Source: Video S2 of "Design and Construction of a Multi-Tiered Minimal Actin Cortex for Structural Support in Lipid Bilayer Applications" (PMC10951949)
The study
The authors attach actin filaments to artificial lipid bilayers on glass through biotin and avidin-family linkers (streptavidin, neutravidin or avidin), and test how linker charge and salt affect the assembly. It is cell-free: purified rabbit skeletal muscle actin, polymerised and stabilised with phalloidin.

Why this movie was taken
To view the same kind of sample in two illumination modes. Red is fluorescence from rhodamine-labelled, biotinylated actin filaments; the bilayer is not labelled in this channel as far as stated. TIRF lights only a thin region above the glass (about 500 nm); widefield reaches deeper into the solution, with lower contrast. Single panel; a "Widefield" label and an inset drawing of the objective and sample, marked 15 um, are seen in the last frame. The 15 um appears to be a depth in the drawing, not a lateral scale bar. The unlabelled first frame is probably TIRF. The text implies a streptavidin linker at low salt, but exact conditions, frame interval and lateral scale are not stated.

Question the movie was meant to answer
How are the actin filaments arranged relative to the bilayer surface, and what does each illumination mode show of them?

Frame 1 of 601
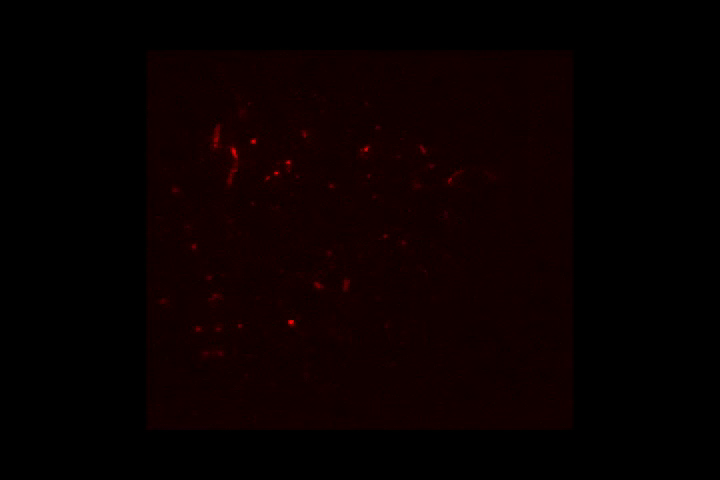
This cell-free mimic of the actin cortex consists of a lipid bilayer on glass, avidin-family linkers and rhodamine-labelled, biotinylated actin filaments. In cells, proteins such as the ERM family tie a constantly remodelled cortex to the plasma membrane. Here tetravalent streptavidin (probably the linker used) should bridge biotins on bilayer and actin, and phalloidin holds subunits in place, so filaments should neither treadmill nor disassemble appreciably. Changes in the signal should therefore mostly reflect filaments moving, binding, detaching or bending away from the surface, or photobleaching. The two illumination modes test whether actin lies flat on the bilayer or extends into solution.

At this moment, actin near the surface is sparse and forms no continuous meshwork. Most of it appears as isolated puncta, with a few short rods and one longer, gently curved filament that must lie close to the bilayer along its visible length. If this is TIRF, as seems likely, the puncta could be short fragments, small aggregates, or the tethered parts of longer filaments whose remainder rises beyond the evanescent field. Paired spots joined by faint signal fit the last idea but do not prove it. A single frame cannot show which filaments are anchored, and actin deeper in solution would be missed. The emptier side may partly reflect uneven illumination.

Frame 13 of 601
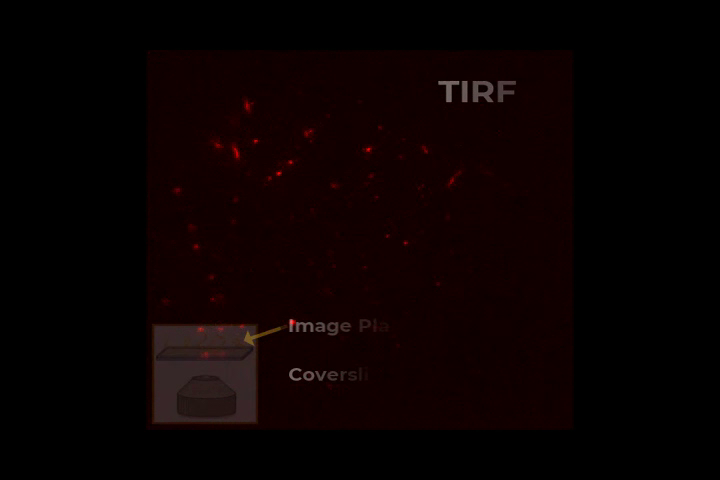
The filaments appear held at fixed points while their free stretches swing in and out of the thin layer near the bilayer. The frame is now labelled TIRF, confirming the earlier guess. Many puncta keep their positions throughout, so they are probably anchored, whereas elongated filaments keep changing visible length. The arched filament on the sparse side briefly lit up along much more of its curve, then shrank back to a short rod. The long curved filament has lost its lower stretch, and a small cluster opened into a loop and closed again.

Such reversible changes do not fit photobleaching or disassembly; thermal bending is the likeliest cause, since evanescent light fades steeply with height. They strengthen the idea that some puncta are tethered parts of longer filaments, though fully bound fragments would look equally still. Two short rods near the centre have disappeared, either by tilting upward or detaching; TIRF alone cannot distinguish these.

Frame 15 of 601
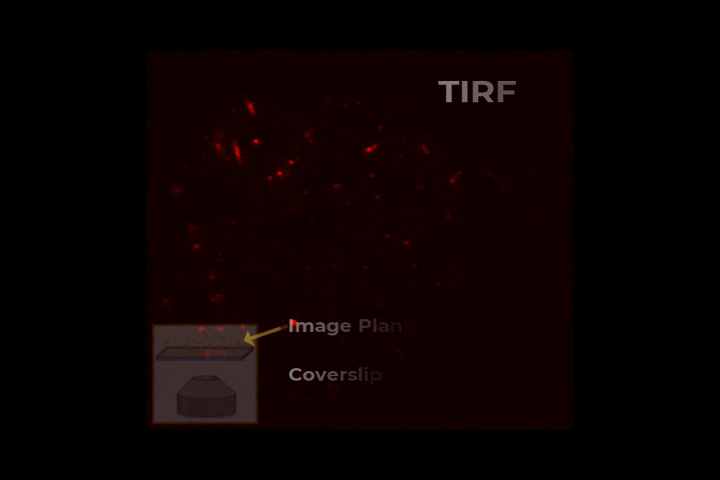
The anchored filaments hold their places over these two frames, while parts of some keep moving within, or just out of, the illuminated layer. The row of three puncta and the scattered spots on the denser side stay put, as tethered actin should. Nearby, one compact spot has stretched into a short rod, a neighbouring cluster has dimmed, and the rod toward the sparse side has shortened slightly. With gains and losses occurring side by side, thermal bending remains a better explanation than bleaching or a change in focus, although changes this small over two frames are close to flicker and none shows binding or release.

The drawing now shows wavy filaments rising from the coverslip, with the image plane close to the surface. That is the authors' model, and it fits spots being the low parts of longer filaments, but the TIRF signal still cannot show what lies above.

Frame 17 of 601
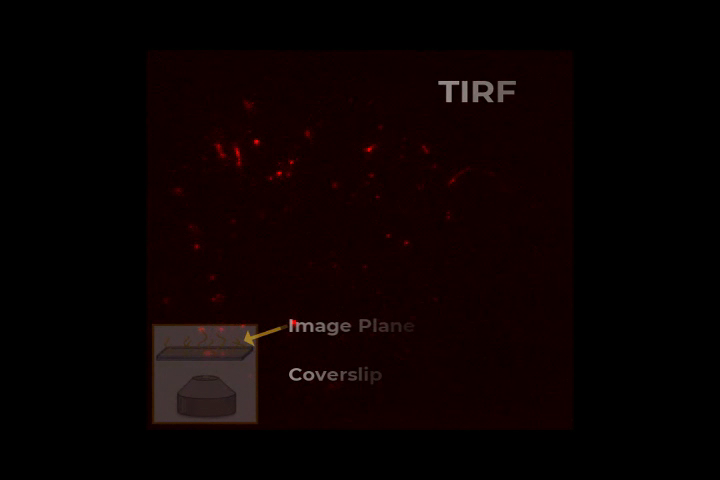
The arched filament on the sparse side has bent back toward the bilayer. Its short rod is again continuous with a thin, fainter arc that reaches well beyond it, along the same curve that lit up earlier. The rod end has stayed put and bright throughout, so it is probably the tethered part, while the fainter arc probably sits higher in the evanescent field. The return shows that the earlier shortening was not severing or bleaching: the rest of the filament was there, just out of reach of the light.

Other filaments change in the opposite direction. The uppermost rod on the denser side has shrunk to a dim spot and a central rod has become more compact, while a neighbouring spot has drawn out into a bent rod. The row of three puncta holds its place. This mix fits each filament fluctuating thermally about its own attachments, although phalloidin-stabilised actin is stiff, so some apparent bending may be pivoting at a tether.

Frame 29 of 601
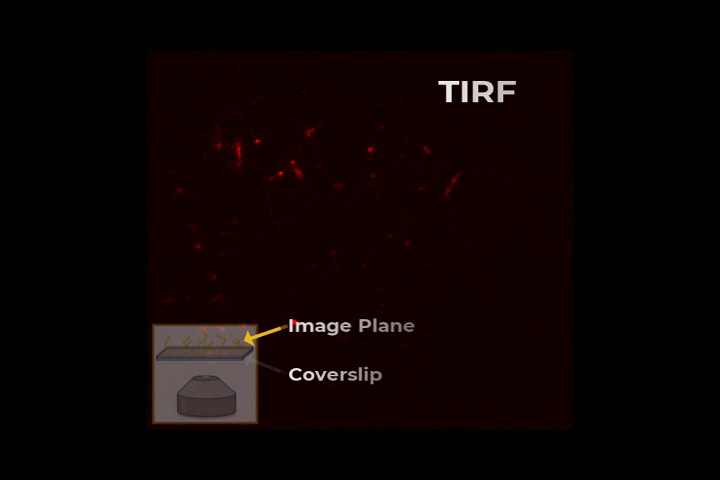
The filaments keep pivoting and bending about points that hold still, and one of these points now looks like it lies within a filament rather than at its tip. The arched filament's far arc faded, returned and faded again; its lit part then swung to a steeper angle and now extends on both sides of the spot I had called its tethered rod end. That corrects my earlier reading: the spot is probably an attachment partway along, with free actin on either side.

On the denser side, one punctum in the row of three kept its place and then drew out a short rod, direct support for some puncta being low parts of longer filaments. Among the paired rods nearby, one brightened and straightened before shrinking to a dim spot, while its neighbour swung upright. A faint link briefly seemed to join their lower ends, so they may be one looped filament, though overlap would look similar.

Other puncta stay fixed, some dimmer, and the faint uppermost spot has vanished, by rising or detaching.

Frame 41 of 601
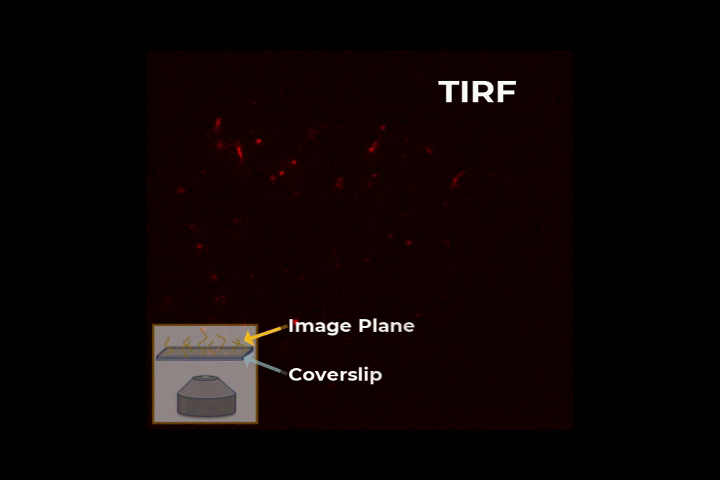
The filaments keep swinging about fixed attachments, and two of them now show a full cycle. The punctum in the row of three that had drawn out a rod held the rod for several frames, then shrank back to a spot in the same place. Its tether is therefore probably at that end, with the rest now above the evanescent field. Farther toward the sparse side, another steady punctum threw out a long rod, shortened, lengthened again and now points more steeply, as a filament pivoting on one anchor would.

The arched filament's lower arm bent down and brightened, then faded, which supports an attachment partway along. Among the paired rods on the denser side, the one that had shrunk to a dim spot again shows a short rod along its former line, above that spot, so it had risen rather than detached. The separate uppermost spot has flickered back only faintly, so it too may simply have lifted.

Near the centre, a rod lit up briefly beside a faint persistent spot and was gone almost at once; it could be a tethered filament dipping down or an unbound one passing by.

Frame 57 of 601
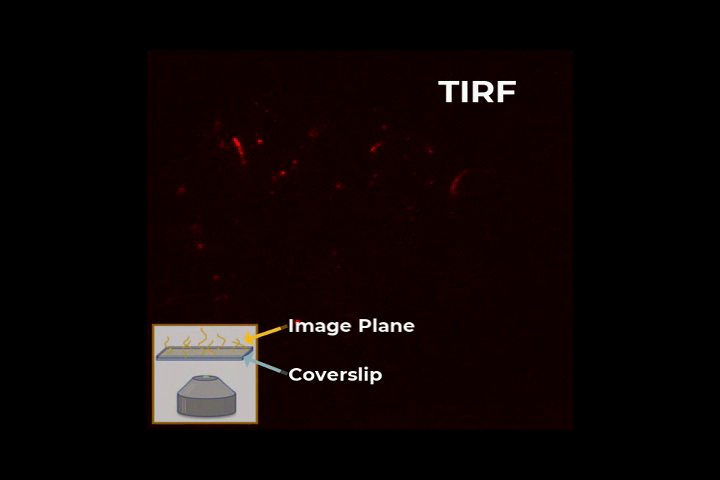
The filaments go on swinging in and out of the evanescent field, and none is seen to settle onto the bilayer. The near-upright rod of the pair on the denser side roughly doubled its visible length by frame 51, then lost about a third of it and tilted; it is now the brightest filament in view. Polymerisation is unlikely with phalloidin-stabilised actin, and growth would not reverse so fast, so the rod probably lay flatter for a moment. Its companion above flared as a short rod and then faded to a diffuse spot.

The steady punctum between the central rod and the arched filament again drew out a long rod and retracted to the same place, a repeat that strengthens the single-anchor reading. The arched filament shrank almost to a spot, then returned as a smooth curve.

One punctum below the centre behaved differently: a small bent cluster flared just beside it, then both faded almost completely. It may have risen or detached, so its earlier stillness did not guarantee permanent anchoring. The row of three still holds its place.

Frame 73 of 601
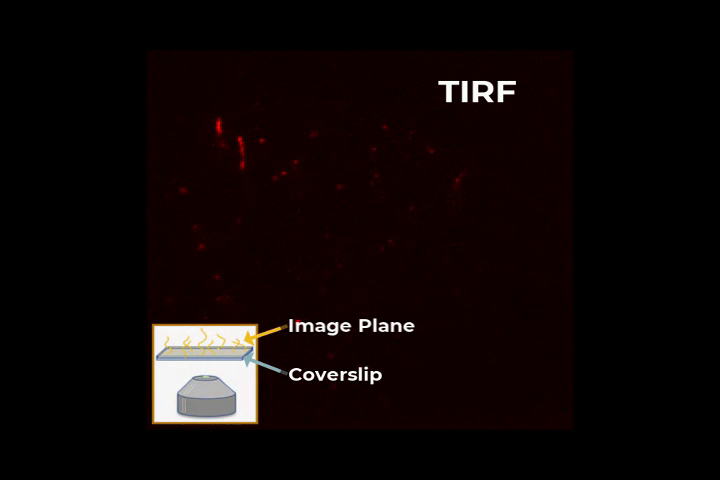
The bright rod on the denser side shortened, lengthened, shrank again and now stands long and nearly upright, so each flatter posture is passing and there is no sign of an extra lasting link. Its companion above returned from a diffuse spot to a rod, dimmed, brightened strongly and swung upright, so it had only risen. The arched filament shrank, regained its long curve and shortened again, and the rod from the steady punctum retracted once more.

Below the centre, actin flares again around the place where a punctum had faded. A compact bright spot lit up a little below that site and was soon gone, then a bent cluster lit almost on it and collapsed to faint spots. A faint spot above held still throughout, and another to the side held still for most of the time. The simplest reading is a filament tethered nearby that dips back toward the bilayer, so the punctum had probably risen rather than detached, though a separate filament passing through would look similar. The row of three still marks stable attachments.

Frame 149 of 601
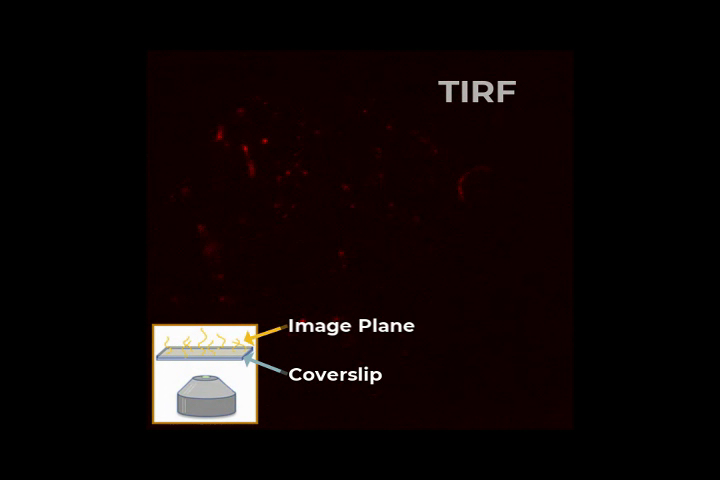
Thermal motion continues to sweep the tethered filaments through the evanescent layer, while the surface signal slowly declines. Spots that hold their place lose about a quarter of their brightness on median, some more than half and a few nothing. Bleaching probably contributes, but so uneven a loss could also come from actin rising or from uneven light.

On the denser side, the upper filament fades while a spot at its lower end remains, then its rod returns. The neighbouring rod twice curls toward that spot, almost touching it, before straightening again. One looped filament remains possible, but two filaments overlapping would look the same.

Farther down that edge, a line of separate spots briefly lights up as a continuous bright rod, then blurs and dims. Some of those spots are therefore probably low points of a single filament. The arched filament regains its long arc and lower arm around the same attachment region.

A bent filament near the lower edge contracts to a bright rod and vanishes; transient contact or a tethered filament dipping would both fit.

I overstated the stability of the row of three: its third spot dims while another appears beside it. A small shared shift of the fixed spots suggests sample drift, not gliding.

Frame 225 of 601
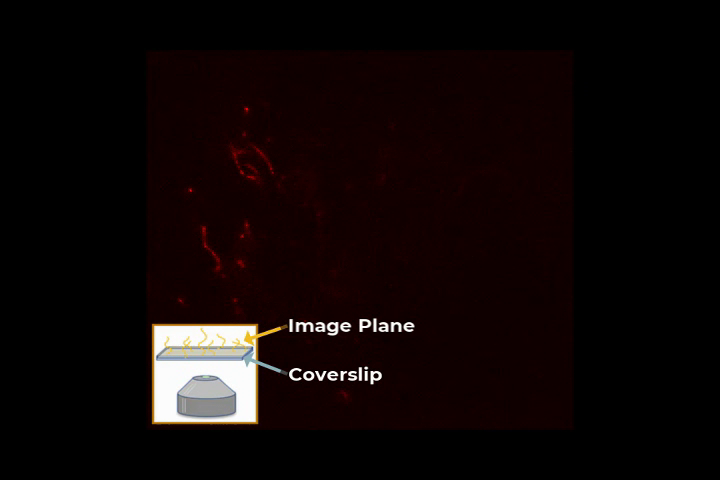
Most of the change here probably comes from which actin is lit or in focus, not from the filaments leaving the bilayer. They first keep flickering as before, the arched filament shortening and re-extending. Then fixed spots along the denser edge brighten about threefold without moving. As the TIRF label finishes fading, nearly all actin on the sparse side dims almost together, including spots that had stayed still, while longer stretches come into view on the denser side. Independent detachments would not be so synchronised, nor would they brighten actin elsewhere, so the illumination, and perhaps the focus, is probably shifting, though the drawn image plane has not moved.

The newly visible lengths are informative. The line of spots along the denser edge is now one continuous, kinked filament with its upper end where the top spot was, strengthening the idea that they were its low points. The rods above it have opened into two facing arcs with a shorter strand between them; this could be one looped filament or several crossing ones. The arched filament persists only as a faint trace, so it is probably dimmed rather than lost.

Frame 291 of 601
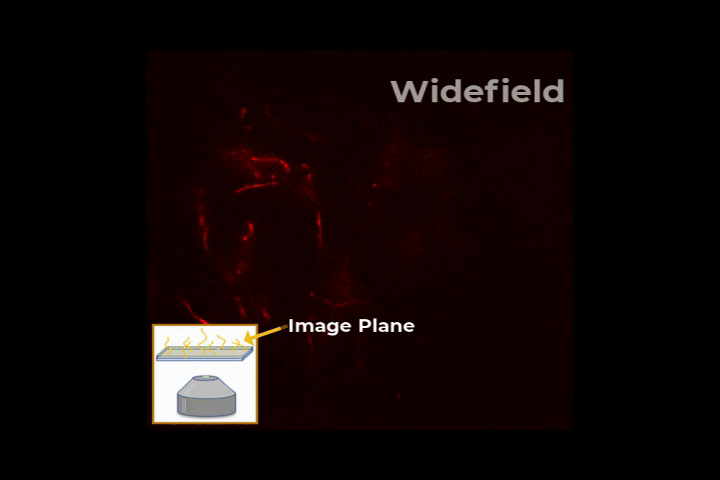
Filaments on the denser side now show as longer strands that trail into haze, as expected of tethered actin that rises off the bilayer. A widefield label fades in, so the near-synchronous dimming in my last note was probably the switch in illumination rather than any change in the actin. Light now reaches raised stretches, but those outside the focal plane blur.

The filaments keep moving. The two facing arcs narrow, then meet at one end, and finally separate into two strands beside a diffuse patch. That patch is probably out-of-focus actin, and whether they are one looped filament remains unsettled. The long edge filament straightens and extends, then shows only a short sharp rod with a blurred top. A spot near the lower edge has drawn out into a long strand, and an upright filament comes into focus toward the centre.

Several spots beside them hold position, consistent with anchors. The arched filament has not returned as a clear curve; faint haze on that side could be raised or unbound actin.

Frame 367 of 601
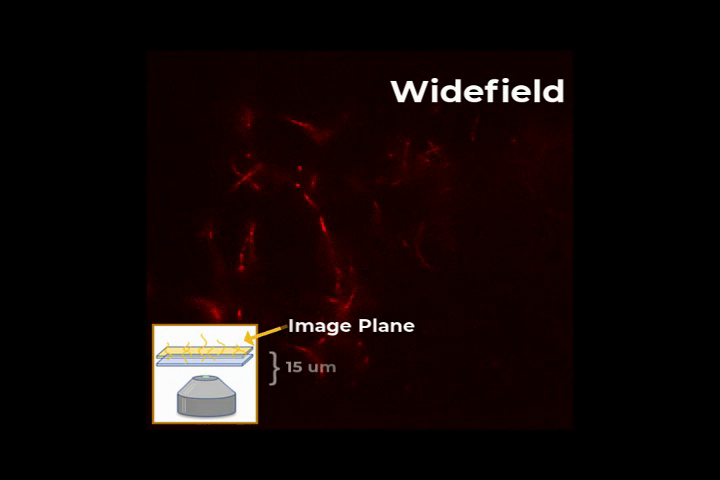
Actin appears to extend well above the bilayer, as a loose, moving layer of filaments. The drawing's image plane lifts off the glass and a 15 µm depth label fades in, yet filaments remain in sharp focus, including a curved strand and a crossed cluster on the formerly empty side. If the focus really rose that far, the sharp spots I called anchors could instead be filaments seen end-on or crossing points. The timing of the drawing need not match the actual refocusing.

The two facing arcs collapsed together and now form an X with free-looking ends, favouring two crossing filaments over one loop. Toward the centre, sharp and blurred stretches line up along one long curve, probably a filament undulating through focus, or several overlapping. A beaded rod beside it pivots and varies in length but keeps its place, so it is probably restrained. Biotin–streptavidin crosslinks between filaments could hold such an upper tier, but no link is resolved.

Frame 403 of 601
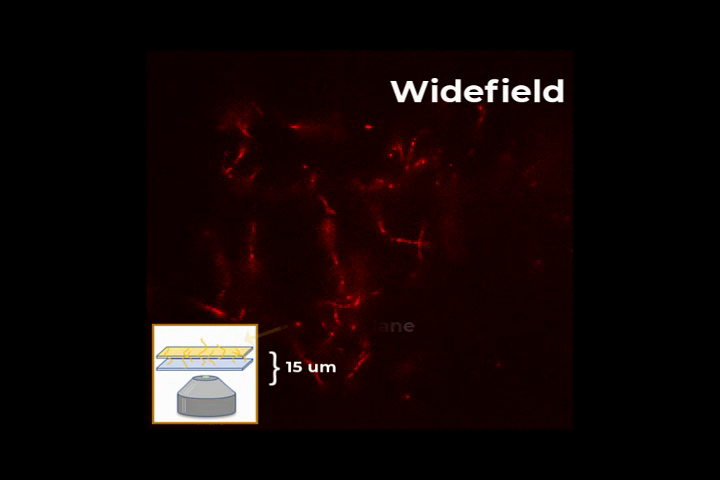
The raised actin now behaves like a loose network, its filaments still swinging while several meeting points persist. Below the long central filament, an upright and a nearly horizontal strand met at a sharp corner, and then their arms arched and crossed while the corner stayed roughly in place. Phalloidin-stabilised actin is too stiff to bend this sharply by ordinary thermal motion, so the corner is probably two filaments meeting, perhaps joined by biotin–streptavidin. On the formerly empty side, the crossed cluster has spread into several arms that converge near one region, as a crosslinked node might; chance overlap remains possible. Nearby, separate pieces lined up as a kinked strand, now crossed by an upright rod.

The central filament keeps its course, with a persistent blurred middle, so that stretch probably lies at a different height. The X on the denser side has reopened into curved strands, weakening my case for two simply crossing filaments. More actin is in focus, probably from refocusing rather than assembly.

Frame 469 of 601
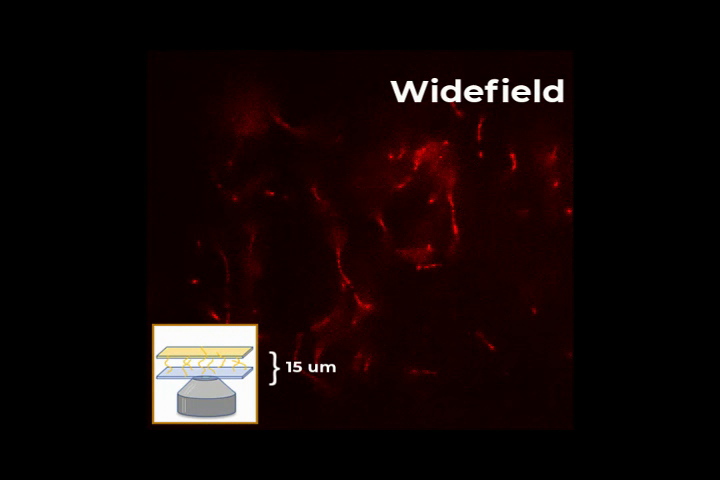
The raised network keeps its main crossing regions while filaments between them bend and tilt through focus. Around the central junction, arms crossed and splayed repeatedly, and a long arc swung into view below, then blurred; a bright corner remains close by. On the formerly empty side, the upright rod and horizontal strand changed angle several times around one place, and the kinked strand briefly re-formed. That persistence favours linked filaments over chance overlap, but by the end this crossing has blurred, with a short rod just below.

The central filament's blurred middle sharpened, then its upper part blurred again, supporting a single filament, or linked ones, undulating in height. The crossed cluster has condensed into a hazy patch, and a nearby hairpin-like pair has given way to one long, steep strand.

Short rods appear at the far edge as clusters on the denser side dissolve into haze. The drawn gap above the glass has widened, so this is probably further refocusing into actin at uneven heights, rather than growth or loss.

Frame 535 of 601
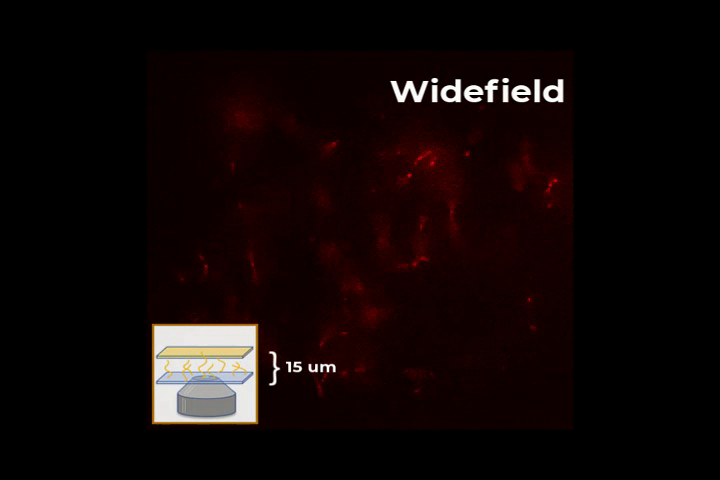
The actin seen here probably extends through a substantial depth, because filaments drop out of focus at different times rather than vanishing together. In the drawing the glass sinks toward the objective while the image plane stays put, consistent with focusing higher in the sample. The long central filament first sharpens, with short arms at its lower end, then breaks into visible pieces and finally leaves only haze along its former course. Such blurring is better explained by focus and tilting than by detachment. Haze on the formerly empty side also dims steadily from about frame 500, so bleaching or refocusing may add to the loss.

On that formerly empty side, at the crossing region followed earlier, two short pieces extend and meet as a continuous U, which sharpens to a corner. The corner then opens into a gap (frames 515–521) and the two arms tilt separately before meeting again, after which one arm blurs. The joint therefore looks like two filament ends meeting rather than one tightly bent filament, and any biotin–streptavidin link there is loose or intermittent. The steep strand beside it shrinks to a bright lower end, then fades. Rods toward the far edge still change angle, so the actin stays mobile, with no clear sign of network breakup.

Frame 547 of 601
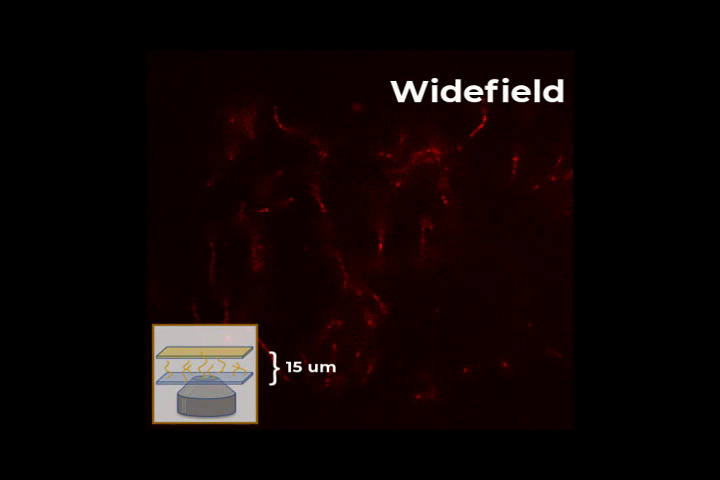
The long central filament has come back into focus along the course where only haze remained, so it had left the focal plane rather than detached or bleached. Its lower stretch sharpens first, and then an arc beyond its upper end, so that the pieces line up as one long, interrupted curve. That arc lies where a separate curved strand was sharp earlier in widefield (frames 303–375), so the curve is probably two or more filaments lying in line, possibly linked, rather than a single one.

A hooked filament and a thin, wavy one near the drawing also sharpen from haze or near darkness within a few frames. Because several gain detail almost together, refocusing probably dominates, although the drawn objective stays still. Thermal motion continues alongside: the wavy filament keeps its general course but changes curvature.

A short side arm briefly appears on the central filament. With no branching protein described, it is probably a crossing or biotin–streptavidin-linked filament. The L-shaped junction beside it loses its horizontal arm, so its linkage remains unproven.

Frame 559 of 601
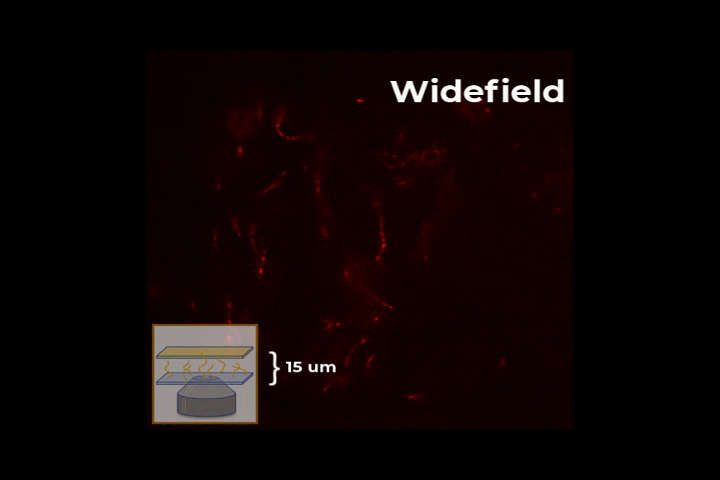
The actin layer keeps exchanging filaments between focus and haze, with gains and losses side by side. An upright filament just beyond the long central one lengthens from a short bright streak into a smooth curve, probably by lying flatter in the focal plane, while its neighbour blurs. A hazy patch toward the denser side also resolves into a beaded rod. Most filaments on the sparse side dim: the hooked one briefly opens into a loop before fading, and the far-edge rods shrink to faint spots. The denser side keeps almost the same overall brightness and the text labels do not dim, so a video fade is unlikely, although the drawing itself is turning transparent. A change in focus or illumination across the field would explain this better than general detachment.

The long central curve's pieces move differently. Its upper arc sharpens into an L-like bend, the middle straightens, and the lower end stays near its old place. Such independent motion supports the arc being a separate filament. The bend itself looks smooth and continuous, so it may be one filament bent in a tilted view, though two meeting ends cannot be excluded.

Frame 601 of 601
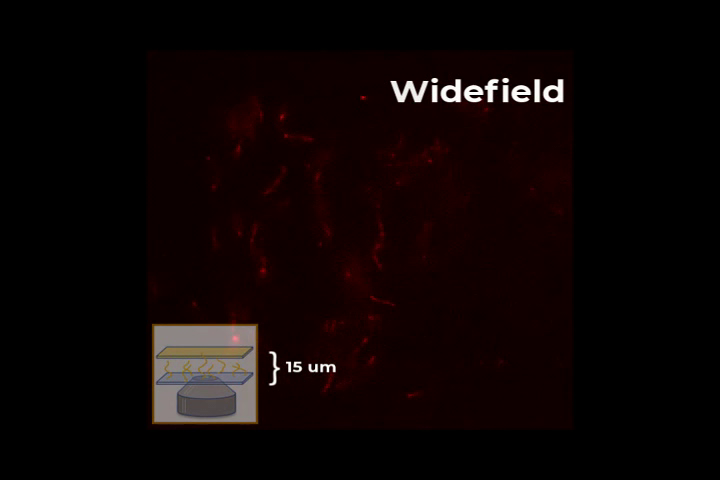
The actin rearranges once more early in this interval, then from about frame 563 every filament, spot and haze patch keeps the same form to the end. Even loose strands stop together, so this is almost certainly a held final image, not new crosslinking or arrest of thermal motion, and it says nothing about stability.

Before the hold, the L-like bend separates into a spot and a short rod. The dark gap falls in the upper arm rather than at the bend, and it appears only as the image stops, so a stretch tilting out of focus explains it at least as well as two filaments parting. The upright filament beyond it becomes wavy and hooked at its lower end, while a short rod below sharpens.

Overall, TIRF showed sparse actin near the bilayer, with free lengths swinging around probable anchors; widefield revealed longer strands at uneven heights. This supports a partly tethered, mobile layer extending into solution. The movie does not resolve biotin–streptavidin links between filaments, and the drawn 15 µm cannot be checked from it.

